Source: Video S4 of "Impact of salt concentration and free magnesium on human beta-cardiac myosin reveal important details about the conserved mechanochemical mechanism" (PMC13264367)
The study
The authors use purified human beta-cardiac myosin motor fragments (subfragment 1, S1), wild type or carrying the dilated cardiomyopathy mutation E525K in the activation loop, and test how salt and free magnesium affect ATPase activity, actin binding and motility.

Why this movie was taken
It is a representative in vitro motility recording, one of four covering wild type and E525K at low and high magnesium. This one is labelled E525K, 10 mM Mg; this probably corresponds to the 8.7 mM free Mg condition in the text. There are no cells: S1 is fixed to a nitrocellulose-coated coverslip through an anti-GFP antibody, and rabbit skeletal actin filaments labelled with Alexa Fluor 555-phalloidin (white on black) lie over it in buffer with 2 mM ATP and methylcellulose, at 25 °C. The myosin itself is not visible. Single panel, fluorescence microscope. The printed clock runs from 00:00 to 00:30, read as minutes:seconds, with about 31 distinct frames, so about 1 s apart. Scale bar 10 µm.

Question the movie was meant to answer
How do actin filaments behave on E525K myosin at high magnesium: do they move, how fast, and does anything change during the recording?

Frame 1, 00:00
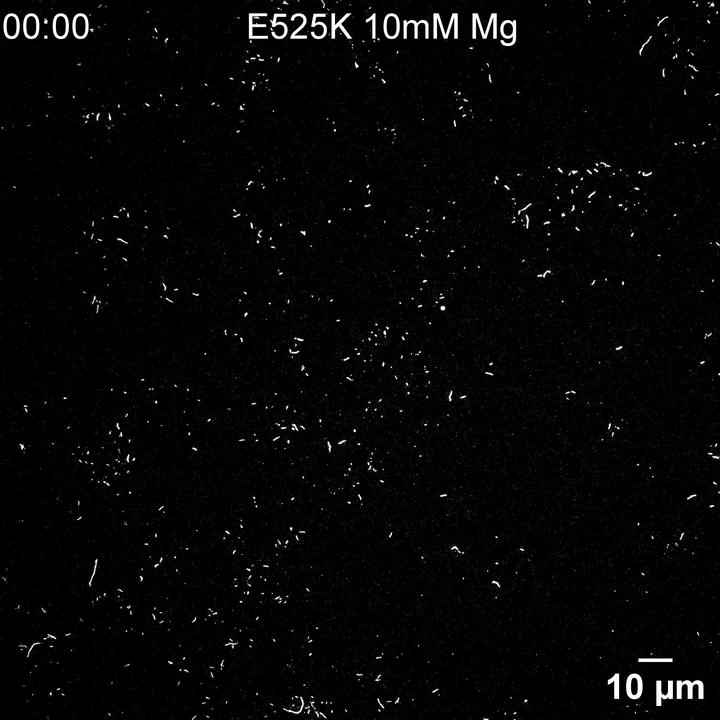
Heads of human β-cardiac myosin, held to the glass by anti-GFP antibody and unseen here, can grip the phalloidin-stabilised actin filaments above them and slide them by burning ATP. Each head binds actin weakly with ADP and phosphate, swings its lever arm as phosphate leaves, then holds on until ADP leaves and a new ATP detaches it. With 2 mM ATP, ADP release probably sets much of this attached time, and so the sliding speed. In a class-5 myosin, bound magnesium slows ADP release and sliding (PMC3662761), so high magnesium should slow sliding here too. E525K swaps an acidic residue for a basic one in the actin-binding part of the head; in earlier work on E525K S1 the actin needed for half-maximal ATPase fell about 30-fold (PMC9691020), probably because the weak, charge-based encounter with actin is stronger. The recording tests how these effects combine.

At 00:00 the actin is mostly in fragments about 1–3 µm long, with a few filaments near 10 µm, lying in focus in loose clusters separated by sparse areas. Myosin binding, helped by methylcellulose crowding, probably keeps them at the surface. Shearing during handling or earlier myosin-driven breakage could explain the short lengths. Some filaments are bent, which suits either sliding or uneven attachment; one frame cannot show whether any is moving.

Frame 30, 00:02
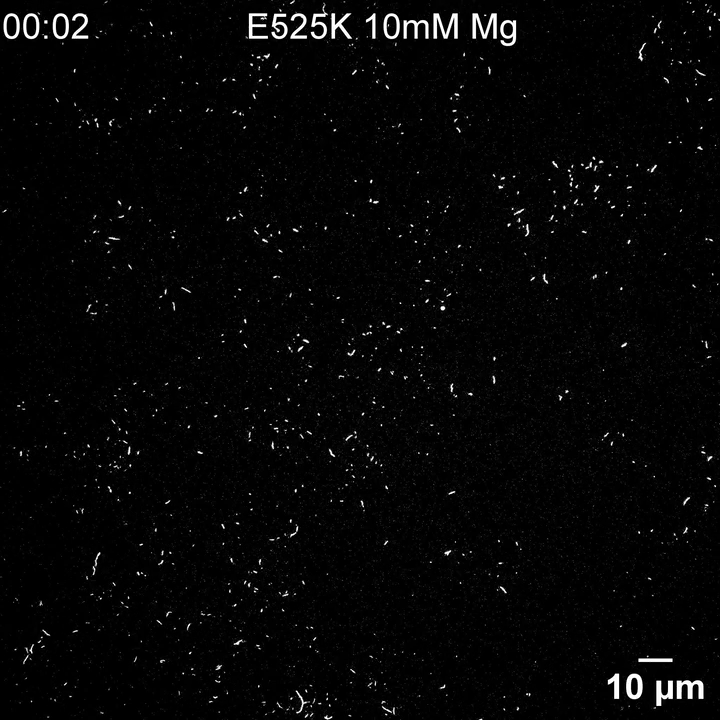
The E525K heads are working motors even in high magnesium: they slide most of the actin, each filament in its own direction. Several short filaments travel about 2 µm in 2 s, roughly 1 µm/s, and one neighbouring pair moves steadily apart. The round aggregate near the centre stays fixed, ruling out drift or flow. Independent directions fit myosin pulling each filament along its own polarity. If a power stroke is about 5–7 nm, this speed implies attachments of only several milliseconds, so magnesium has probably not made ADP release prohibitively slow; how much it slows sliding needs the low-magnesium recording.

Long filaments are being strained and shortened. One about 7–8 µm long at lower left loses a short piece from its rear by 1 s, and the rest goes from straight to wavy at the back by 2 s while its leading tip keeps advancing about 1 µm/s. So the front is not held; the rear probably snags while heads further forward pull. Near the upper right corner a straight filament of about 4 µm becomes two short pieces between 1 and 2 s, and a kinked filament right of centre loses its tail by 1 s. This favours myosin-driven breakage, known from other motility assays (PMC7948409), as one source of the short fragments, although overlapping filaments pulling apart could look similar.

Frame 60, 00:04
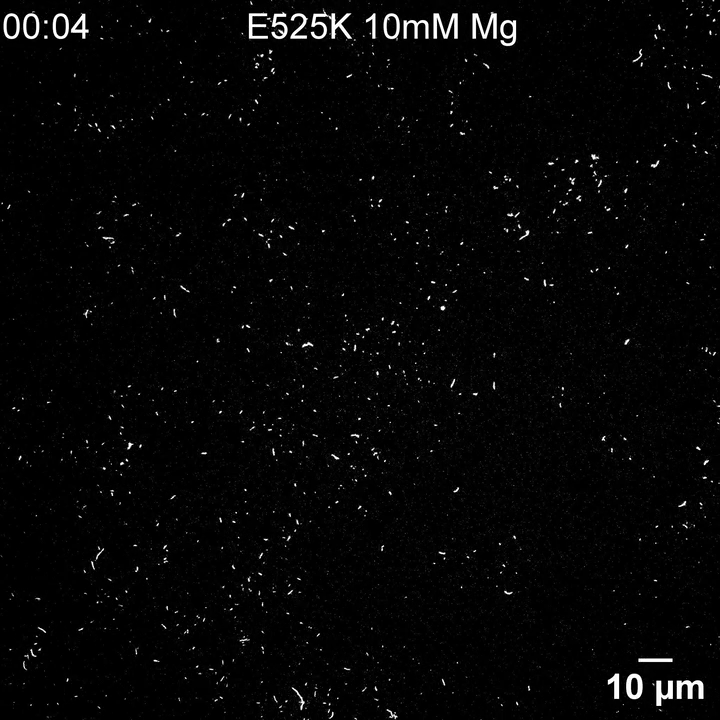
E525K heads keep sliding actin, with no arrest in the first 4 s. The diverging pair right of centre keeps separating along one line, from about 6 to 9 µm apart, each filament covering a similar distance each second. Their speed and that of several other short filaments is about 0.6–1 µm/s, a little below the first 2 s. Because filaments moving in all directions took their longest step together between 1 and 2 s, uneven frame spacing explains this better than slowing motors. Continued sliding suggests that many heads share each filament and that ATP is not limiting.

Longer actin is bent and apparently broken by unevenly distributed motor force. Below the dense cluster at upper right, one filament bends at 3 s and is two pieces by 4 s, and the wavy filament at lower left is two pieces by 3 s. Probably some heads hold while others push or pull, and sharp bends snap; extra weak binding by E525K could add drag, but only the wild type can test that. The kinked filament right of centre, having already lost its tail, instead straightens as its front advances. Two filaments left of centre meet and look like one, so some apparent breaks could be overlaps separating.

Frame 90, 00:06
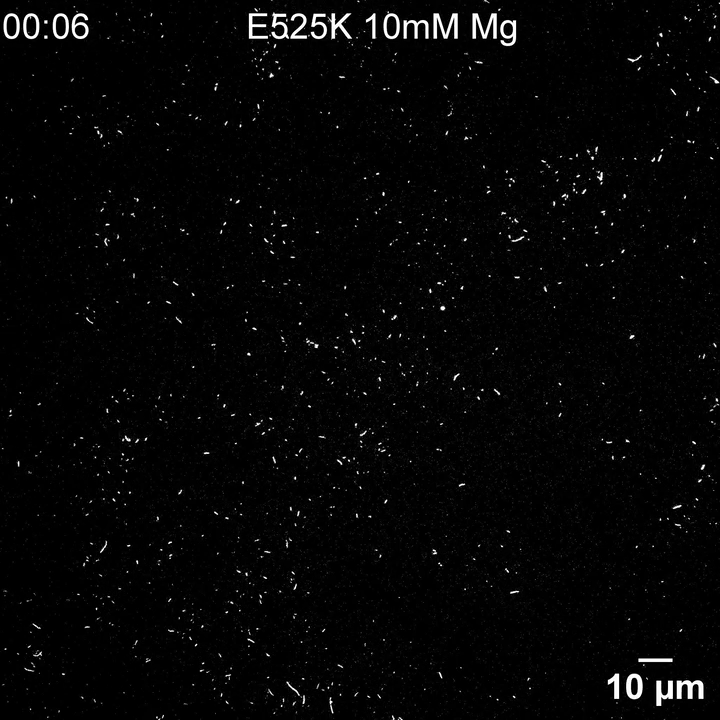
E525K heads keep sliding actin at about 1 µm/s through 6 s, and several filaments now show how their path is set. Right of centre, a filament's body swings from upright through a curve to diagonal as it advances about 2 µm, and a hooked filament near the upper right edge turns similarly without breaking. Probably the free leading tip fluctuates until the next head catches it, and the heads behind then push the body along that route. So a bend need not mean a stall.

The diverging pair is now about 12 µm apart, up from 9 µm. The two were already separate filaments, about 3 µm apart, at the start, and their opposed travel fits opposite polarities.

Left of centre, the shape made when two filaments met at 4 s is compact at 5 s and beaded at 6 s. Because two filaments went into it, crossing and separation explain the beads better than buckling and breakage of one filament.

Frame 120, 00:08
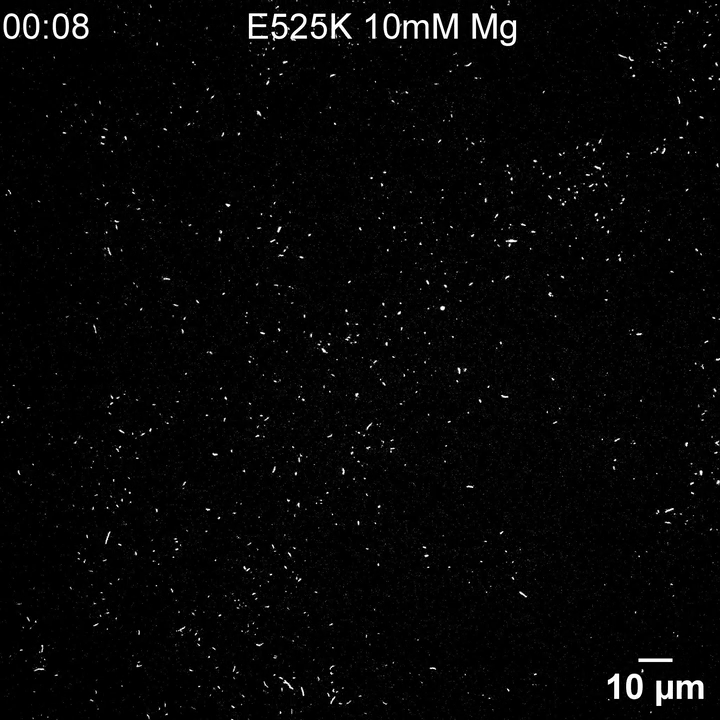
E525K heads keep sliding most actin without stalling, and heads on the same patch of glass drive filaments in different directions. In a small cluster left of centre, one short filament moves outward one way while two neighbours move the opposite way, as expected if each filament's polarity sets its direction.

Several filaments advance about 2.5–3 µm over the nominal 2 s, slightly faster than before. Filaments across the field move less from 6 to 7 s than from 7 to 8 s. Because they change together, uneven frame spacing, hidden by the whole-second clock, is likelier than motors speeding up.

The clearest break is right of centre, below the aggregate: a curved filament of about 3 µm, followed as one piece from 4 to 7 s, is two by 8 s, with no other filament meeting it. Bending has different outcomes. The curved rod at lower left straightens as it travels, and the horizontal filament at lower right turns diagonal without breaking. The long filament near the lower edge, continuous at 7 s, looks like separate pieces at 8 s. Probably its front was held while heads behind pushed, though a sharp bend or crossing filaments could look similar.

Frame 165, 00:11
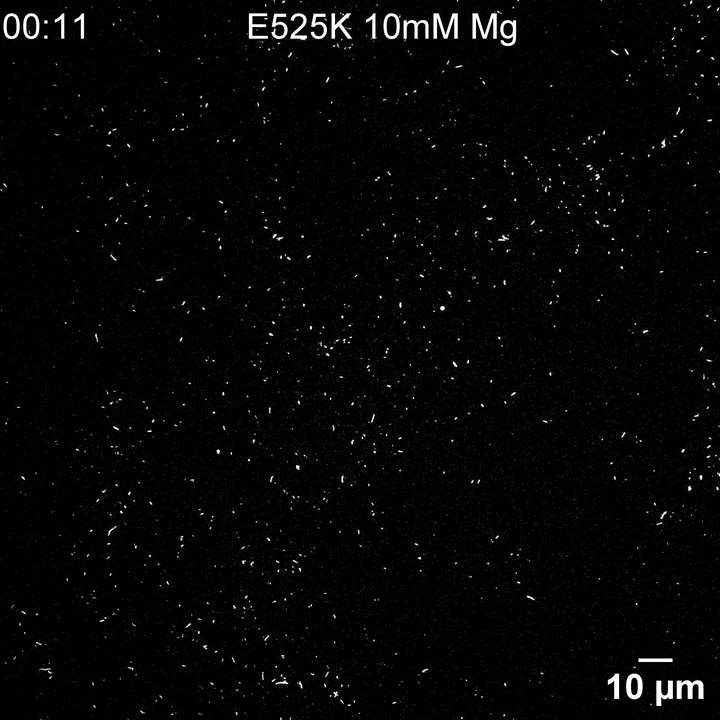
E525K heads keep sliding actin at high magnesium: several trackable filaments advance about 2–2.7 µm over the nominal 3 s, or 0.7–0.9 µm/s, while the central aggregate stays put. The faster apparent movement before 8 s did not last, which supports uneven frame timing rather than a change in the motors.

Another clear break comes right of centre, in the lower filament of the earlier diverging pair. It is one piece with a kinked rear at 9 s and two pieces by 10 s; by 11 s the longer front piece is a straight rod travelling on, while the short rear piece heads off another way, nearly 4 µm from it. It had been followed as one filament from the start, so a snap at the kink is likelier than two filaments uncrossing: a fragment whose front end points a new way can leave in a new direction without opposite polarity. Further toward the right, a filament also seems to shed a piece by 11 s, but there a small filament has simply crossed it.

Bending alone does not cut actin: the rod at lower left, straight earlier, curves again while advancing about 2.5 µm, probably because successive heads steer its leading tip.

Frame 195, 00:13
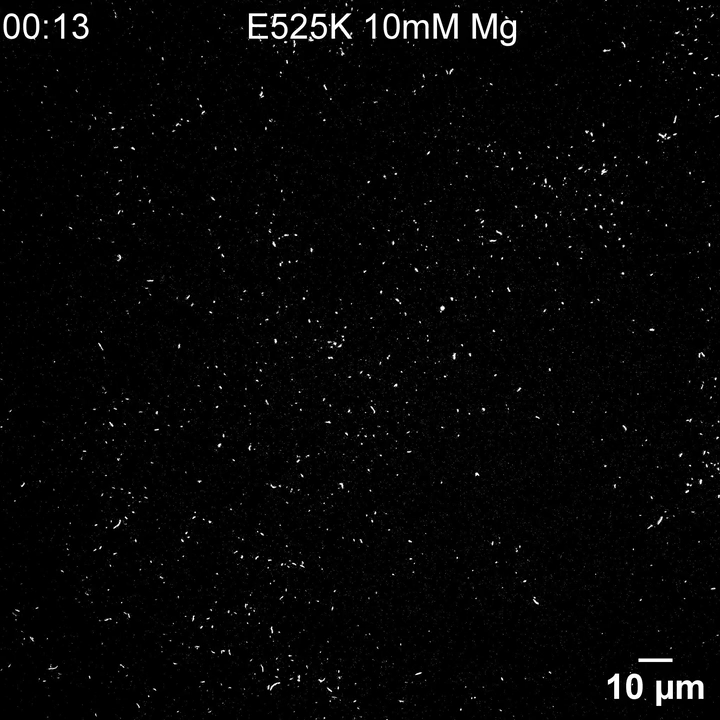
E525K heads keep sliding actin at an undiminished pace: well-separated filaments right of centre advance about 1.7–2.7 µm in the nominal 2 s, roughly 0.8–1.3 µm/s, within the earlier spread. ATP depletion or accumulating dead heads would be expected to slow filaments progressively, and neither is evident.

Actin's flexibility lets heads redirect it sharply. A straight filament at left, above mid-height, curls into a tight hook by 13 s without visibly breaking, and the rod at lower right bends at one end while advancing. Probably a held or diverted leading tip makes the body behind it buckle.

Near the right edge, two filaments lie in line and travel the same way, but the front one pulls ahead, opening a gap. That fits a broken filament whose rear half is dragged, though no break was seen. Above centre, a tangled pair simply slides apart.

The filament that came apart right of centre at 10 s stays in two pieces: its front rod travels on while the dim rear remnant falls about 6 µm behind, still moving on its own path.

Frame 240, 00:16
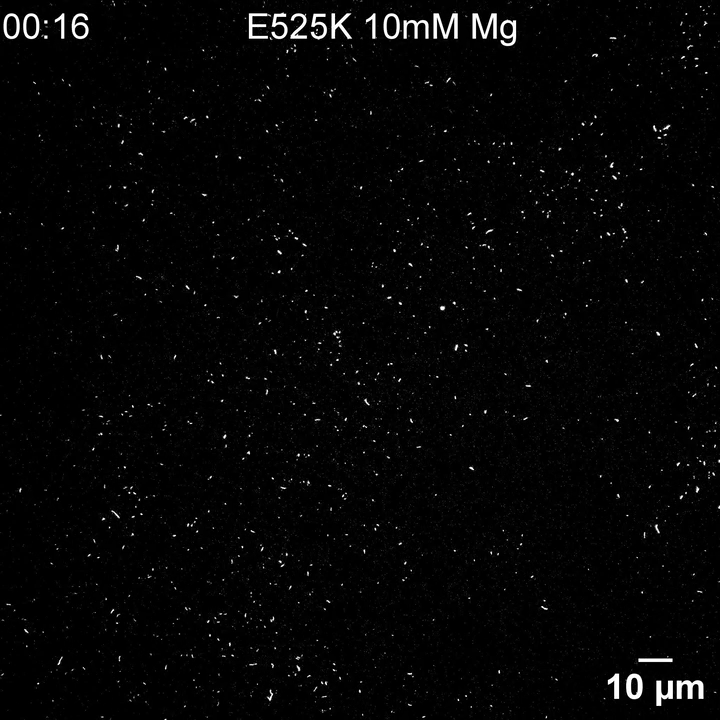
E525K heads keep actin sliding at about 0.75–1.2 µm/s. Filaments right of centre and the bent rod at lower right advance roughly 2–3.5 µm in the nominal 3 s, so halfway through the recording high magnesium has produced no arrest or progressive slowing. Tracked filaments cover about one and a half times the distance from 15 to 16 s as in the preceding second, in different directions; this again points to uneven frame spacing, not a burst of faster ADP release.

Tight bends can relax. The left-hand hook opens into a rod by 14 s and moves on, and a hooked filament at the right edge straightens while advancing, probably as a held point releases and the heads pull the filament along its new path. Others shed a piece: the rod at lower right has lost its bent end by 14 s, and the short fragment then travels beside it.

Of two neighbouring filaments right of centre and above the aggregate, the lower compacts from 14 s and resembles several dim pieces by 16 s, while the other curves intact. This suggests buckling then breakage, though overlap could mimic it.

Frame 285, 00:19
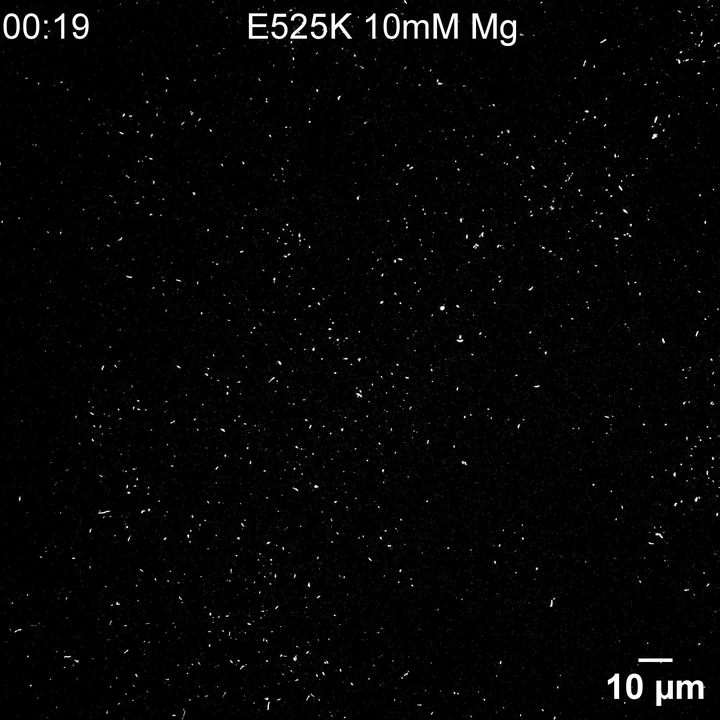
E525K heads keep sliding actin at an unchanged pace: well-separated short filaments right of centre and toward the right edge advance about 2.5–3 µm in the nominal 3 s, or 0.85–1 µm/s, in different directions. Nearly two-thirds through the recording, there is still no sign that ATP is running down or that rigor-like dead heads are accumulating.

The clearest steering yet is at lower left. A roughly 3 µm filament goes from diagonal through an arch to horizontal while moving about 3 µm, without breaking. Its leading end turns first and the body follows, which supports successive heads catching the tip and setting the path, rather than a stalled front.

Another filament, just below centre, advances a similar distance but curves at 18 s and looks compact and forked at 19 s. It has probably buckled behind an impeded tip, though a crossing filament could look the same. Below the aggregate, two neighbouring filaments converge into one compact shape, showing how easily overlap can imitate folding.

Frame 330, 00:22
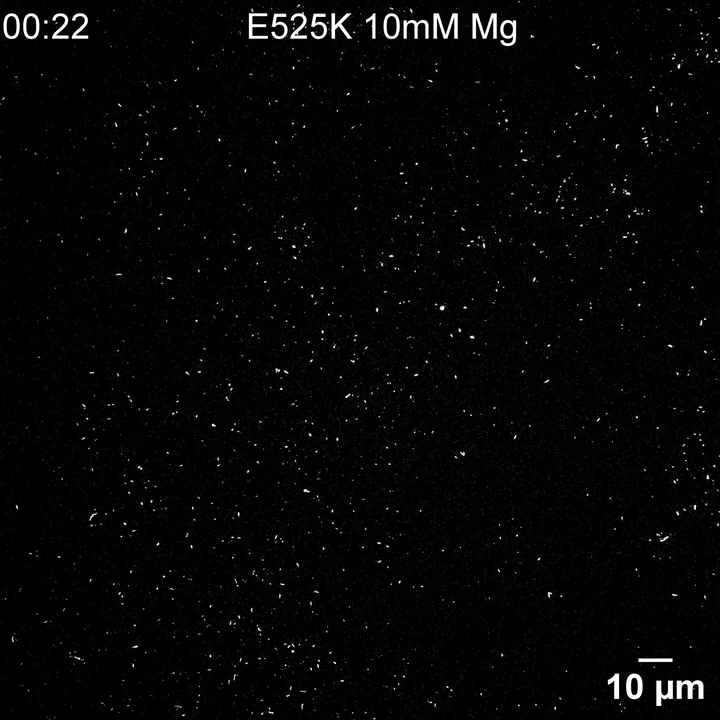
E525K heads keep sliding actin at an unchanged pace at high magnesium: well-separated filaments right of centre advance about 2.5–3.3 µm in the nominal 3 s, or 0.85–1.1 µm/s, in different directions.

The compact shape below the aggregate now resolves. It comes apart into three pieces by 20 s, and two of them then travel in opposite directions, from about 2 to 6 µm apart, while the third leaves between them. Only two filaments were seen to enter it, a longer one and a short one, so overlap explains part of the shape but one of them probably also snapped; a third, unresolved filament is the alternative. The forked shape just below centre likewise becomes a straight rod and moves on, so a released fold or an uncrossing is likelier there than lasting arrest.

Breakage remains plausible near the upper right. One of two bright neighbouring filaments slides away intact, while the other bends and becomes a row of dimmer pieces by 22 s, probably torn by uneven pulling. At lower left, the recently straight filament arches again as it advances, without visibly snapping.

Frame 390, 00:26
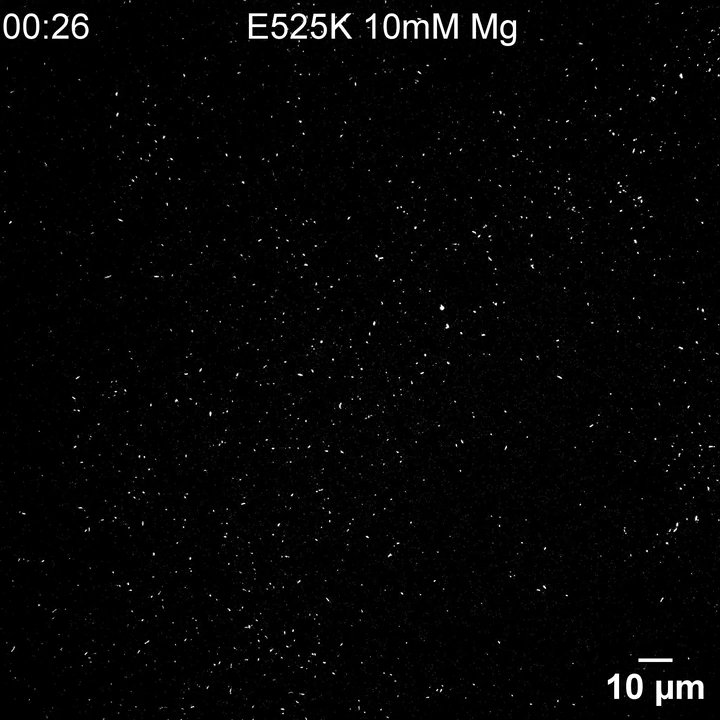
E525K heads keep sliding actin at an unchanged pace: well-separated filaments right of centre and toward the right edge advance about 2.5–4 µm in the nominal 4 s, or 0.6–1.05 µm/s, in different directions. The larger step from 24 to 25 s again suggests uneven frame spacing.

The arch at lower left now probably breaks. It looks divided at 23 s and is two pieces by 24 s, which separate to about 7 µm by 26 s. Diverging travel does not rule out one filament here, because fragments from either side of a tight bend share polarity yet point different ways; overlap remains possible. The hooked filament at lower right likewise compacts, then appears as two pieces.

Just below centre, by contrast, two in-line pieces slide apart in opposite directions by 24 s. With no tight bend, this implies opposed polarity, so they are probably overlapping filaments. Nearby, a diagonal filament turns upright while advancing about 4 µm intact, so steering still works without breakage.

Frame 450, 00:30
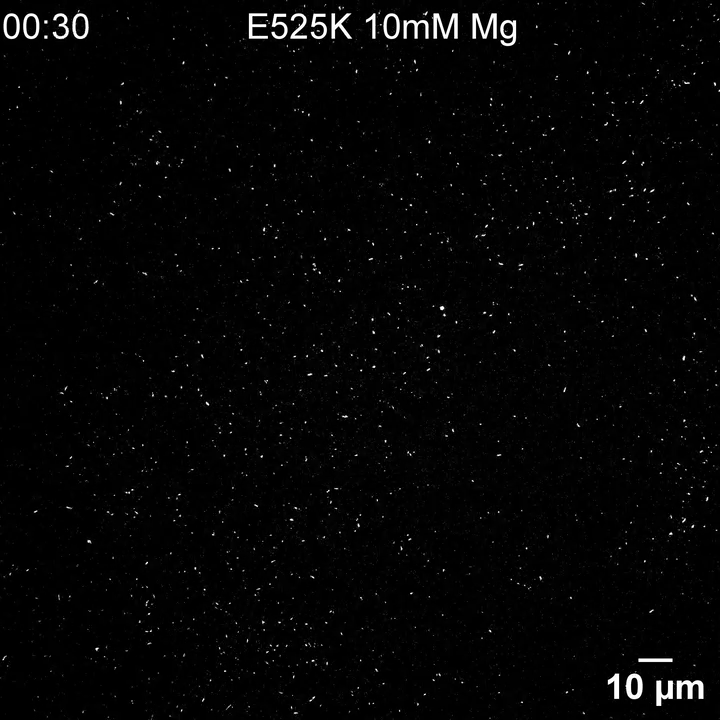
E525K heads are still sliding actin at an unchanged pace when the recording ends: several trackable filaments advance about 3–4.3 µm in the nominal 4 s, or 0.75–1.1 µm/s. Two filaments right of centre, above the fixed aggregate, travel almost head-on and close from about 12.7 to 6 µm apart, as opposite polarities predict. Near the right edge, filaments turn from diagonal toward upright as they advance, still intact.

A compact, hooked shape beside the aggregate becomes two filaments by 27 s, which move apart to about 6.5 µm. Two separate short filaments had approached this spot by 24 s, and each leaves roughly along the line it arrived on, so they have crossed rather than snapped. Near the upper right, a folded filament opens into a rod and moves on.

No filament near 10 µm remains; the longest is about 3.5 µm and most are about 1–2 µm. Since the start, filaments longer than 3 µm have fallen from about 70 to fewer than 10, while the number that can be detected has risen by about 30%. Departure or dimming would lower the count, so sustained force has probably fragmented the long ones. High magnesium therefore neither stops E525K motility nor progressively slows it within 30 s; how much it lowers speed needs the companion recordings.

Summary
E525K cardiac myosin heads, fixed to the glass and unseen, slid actin throughout the 30 s recording. Each head binds actin, swings its lever arm as phosphate leaves, and lets go after ADP leaves and ATP binds; attached time, probably set largely by ADP release, limits speed. By 00:02 most filaments were moving in independent directions while an aggregate stayed fixed, so motors, not flow, drove them. Nominal speeds were mostly 0.6–1.2 µm/s, median about 0.9, with no progressive slowing through 00:30.

Bends formed repeatedly. Some filaments were steered intact, as at lower left by 00:19, probably as successive heads caught the leading tip. Others broke while followed as single filaments, for example two right of centre at 00:08 and 00:10, although several other apparent breaks were filaments crossing, as beside the aggregate at 00:26. Actin began clustered, with a few filaments near 10 µm, and ended as scattered pieces mostly 1–2 µm long. Uneven pulling probably caused the shortening; other motility assays show motors buckling and severing actin (PMC7948409).

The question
This movie answers most of it. Filaments clearly move on E525K at high magnesium, and only about 2% of those that could be followed stay put. Speed shows no sustained change: the median is 0.9 µm/s in each quarter. The brief jumps, as at 00:08 and 00:25, are timing: about every third step is longer for nearly all filaments at once, and the three companions show the same kind of rhythm. What changes is the actin, which becomes shorter and more dispersed, as 00:00, 00:13 and 00:30 show.

By the same nominal clock, wild type at high magnesium slides at only about 0.4 µm/s, while at low magnesium wild type reaches about 3 and E525K nearly 4 µm/s. So magnesium slows both, probably through ADP release, and E525K appears less slowed. This is one field per condition. The low-magnesium wild-type speed is about twice the 1.6 µm/s quoted for wild-type S1 (PMC9691020), which may reflect other conditions or a clock that is not true time, so ratios are safer than absolute speeds.

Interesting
First, clusters and rows of short filaments at 00:00, notably at upper right, spread until the scatter is close to random by 00:30. The slower wild type at high magnesium also starts clustered but stays so, while both low-magnesium fields are already even at 00:00. The rows may be recently broken long filaments whose pieces wander apart at a rate set by sliding speed. I am confident of the dispersal, but not of its origin. Recording from the moment ATP arrives would test it.

Second, actin shortens while motility continues. Filaments over 3 µm fall from about 70 to fewer than 10 while the count rises by about 30%, so dimming or departure alone cannot explain it. All four recordings shorten and gain filaments, so breakage needs neither E525K nor high magnesium. Measuring length over time with and without ATP would show whether motors cause it; breaks per micrometre slid would show whether E525K's stronger actin affinity adds to it.

Third, filaments of about 1–2 µm keep pace even late on, and those that look shorter than 1 µm are only about 10% slower, suggesting that enough heads engage even short actin. My confidence is moderate, because the faintest pieces were not followed. Plotting speed against length at several head densities, for both myosins, would test whether E525K sustains short filaments better.

